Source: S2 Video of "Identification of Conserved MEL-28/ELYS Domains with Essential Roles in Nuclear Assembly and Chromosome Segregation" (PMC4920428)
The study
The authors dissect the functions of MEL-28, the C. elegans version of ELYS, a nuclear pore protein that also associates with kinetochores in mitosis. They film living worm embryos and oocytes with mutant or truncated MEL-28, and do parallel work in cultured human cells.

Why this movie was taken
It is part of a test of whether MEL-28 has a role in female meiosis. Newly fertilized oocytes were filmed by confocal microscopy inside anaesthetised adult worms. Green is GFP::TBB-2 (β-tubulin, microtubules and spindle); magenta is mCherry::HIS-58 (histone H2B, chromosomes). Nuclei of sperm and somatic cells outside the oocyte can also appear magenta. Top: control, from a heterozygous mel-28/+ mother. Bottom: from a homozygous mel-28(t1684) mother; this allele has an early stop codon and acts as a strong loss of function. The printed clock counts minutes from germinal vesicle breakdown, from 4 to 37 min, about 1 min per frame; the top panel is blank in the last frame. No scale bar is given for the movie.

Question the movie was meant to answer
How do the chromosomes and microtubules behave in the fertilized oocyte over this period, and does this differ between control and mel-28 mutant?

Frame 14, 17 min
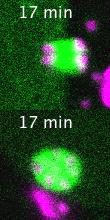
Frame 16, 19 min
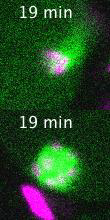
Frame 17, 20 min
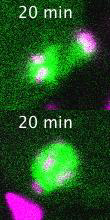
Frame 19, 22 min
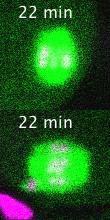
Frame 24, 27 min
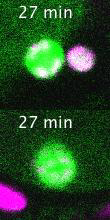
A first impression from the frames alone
The mutant never forms a chromosome-free central microtubule block between two chromosome sets. Seen: the control clears chromatin from a dense GFP::TBB-2 block lying between two sets at 16-18 min, and again at 28-29 min. At 15-19 min the mutant spindle is equally compact, but its bodies stay spread around the rim and interior. At 28-32 min its loose interior and cortical groups have stragglers between them and patchy tubulin. Established: C. elegans meiotic anaphase depends largely on central spindle microtubules pushing the sets apart. Inference: MEL-28 may be needed to turn the metaphase spindle into a pushing midzone. Alternatively, chromosomes that cannot let go of each other may prevent a midzone from clearing. An end-on view at 16-19 min could hide a block, but it explains the 28-32 min stage less well.

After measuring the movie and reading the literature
Chromosomes stay inside the mutant egg's spindle
In the one filmed worm egg lacking normal MEL-28, no frame at the expected division times shows two cleanly parted chromosome groups with a bright band of microtubules between them, which is how the authors' own reported segregation failure looks on film.

What could not be tested comes first: there is one mutant oocyte, apparently in single sections, with no midzone marker. The movie can show whether chromosomes part, not why they do not.

A normal worm oocyte divides its chromosomes twice, each time leaving a thick band of microtubules between two departing sets. The first reader noticed that the mel-28 oocyte never shows this band. By a chromatin gap score, 6 of 6 control anaphase frames empty in the middle (0.22 or less), and 0 of 11 matched mutant frames do (lowest 0.33). Control frames degraded to mutant contrast and noise keep their gap at 16-18 and 27-28 min.

Several results cut against a strong 'never'. At 29 min the degraded control scores the same as the mutant, and the mutant then has two loose groups as far apart as the control's, with stragglers between. The score is imperfect: it reads 0.12 in control at 23 min, with no division under way, and 1.01 at 19 min, when one control set was out of focus. A set can therefore be hidden. Both genotypes show a chromatin-poor centre at 26 min, a rosette rather than a midzone. And the paper's own failure is incomplete, at 5/6 and 4/6 embryos.

The first reader's details need correcting. The mutant spindle is 1.6 to 1.8 times larger than control at 17-18 min; its tubulin is dense then and dims only at 28-29 min. One chromatin body, probably from the spindle, lies toward the cortex at 20-22 min with a tubulin focus.

The mutant is round at 18-19 min, so an end-on view could hide a gap. At 22-25 min, seen from the side, one spindle still carries three tiers of bodies, which makes failure of the first division in this oocyte likely.

The mechanism is untested. If chromosomes do not part, no chromosome-free band can appear, whatever the midzone does. Midzone pushing, lateral attachment, retained cohesion and kinetochore faults all remain possible. I lean to an upstream kinetochore or attachment fault because MEL-28 coats the chromosomes and later work is cited for that role, but I could not read that work.

The paper's Fig 1C shows this same pair of embryos, and its legend draws this contrast. Its Discussion already suggests weak lateral attachments or faulty spindle architecture. The two Hattersley papers, 2016 and 2022, could not be opened. No other movie opened shows tubulin in a mutant oocyte.

I conclude: a real difference in one oocyte, already reported by its authors, with its cause open.

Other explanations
1. MEL-28 needed to turn the metaphase spindle into a pushing midzone (finder's reading). Seen for: tubulin dims at 28-29 min. Known for: central spindle microtubules and CLS-2 activity are needed for separation. Against: dense tubulin at 15-19 min. Needs AIR-2, CLS-2 or SPD-1 imaging in the mutant, which cannot be run here. About 20%; may coexist.
2. Homologs or sisters cannot let go. For: gives the same picture. Against: groups partly apart at 29 min and scattered bodies at 36-37 min. The authors argue that the APC is unaffected, which does not test separase. Needs a cohesin readout, not available. About 10-15%.
3. End-on view or out-of-focus set. For: round mutant spindle at 18-19 min (eccentricity 0.28) and a proven miss in control 19 min. Against: side-on tiers at 22-25 min. Needs z-stacks, not available. About 15% for division I, 5-10% for both.
4. Noise or weak histone signal: tested and rejected, except at 29 min.

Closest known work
Nearest, opened: PMC4920428 (source). Same two embryos and the same contrast; what is left is only a measurement of the gap in one oocyte, the re-expansion and the 28-29 min dimming.
PMC5684144 (opened, passages): central spindle microtubules push oocyte chromosomes apart and loss of CLS-2 activity blocks segregation. Same outcome, different gene.
PMC4481507 (opened, passages): lateral bundles, not pushing, drive separation; competing mechanism, no MEL-28 found in the passages read.
PMC10156168 (opened for MEL-28): cites Hattersley 2022 for MEL-28 and CENP-C in meiotic kinetochore assembly.
PMC10329006 (opened for MEL-28): only a reference-list match. PMC7787666 (opened): cites Hattersley 2016 for PP1 at cup-shaped kinetochores.
Not opened: Hattersley 2016 (PMC5094371, a check: not in the collection) and Hattersley 2022 (no PMC id found). Either may already describe the mutant midzone.

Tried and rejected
Noise or low contrast (rejected by degraded control frames, except 29 min). End-on view as the whole explanation (side-on tiers at 22-25 min), though not excluded at 18-19 min. Valley depth as a stand-alone test: rejected, since control 23 min scores 0.12 and control 19 min scores 1.01. Total chromatin as a ploidy test: signal varied with focus, not used. Tubulin-chromatin anticorrelation at 28-33 min: r -0.17 to 0.29, no pattern. Control 32-34 min valleys: near-empty signal, discarded.

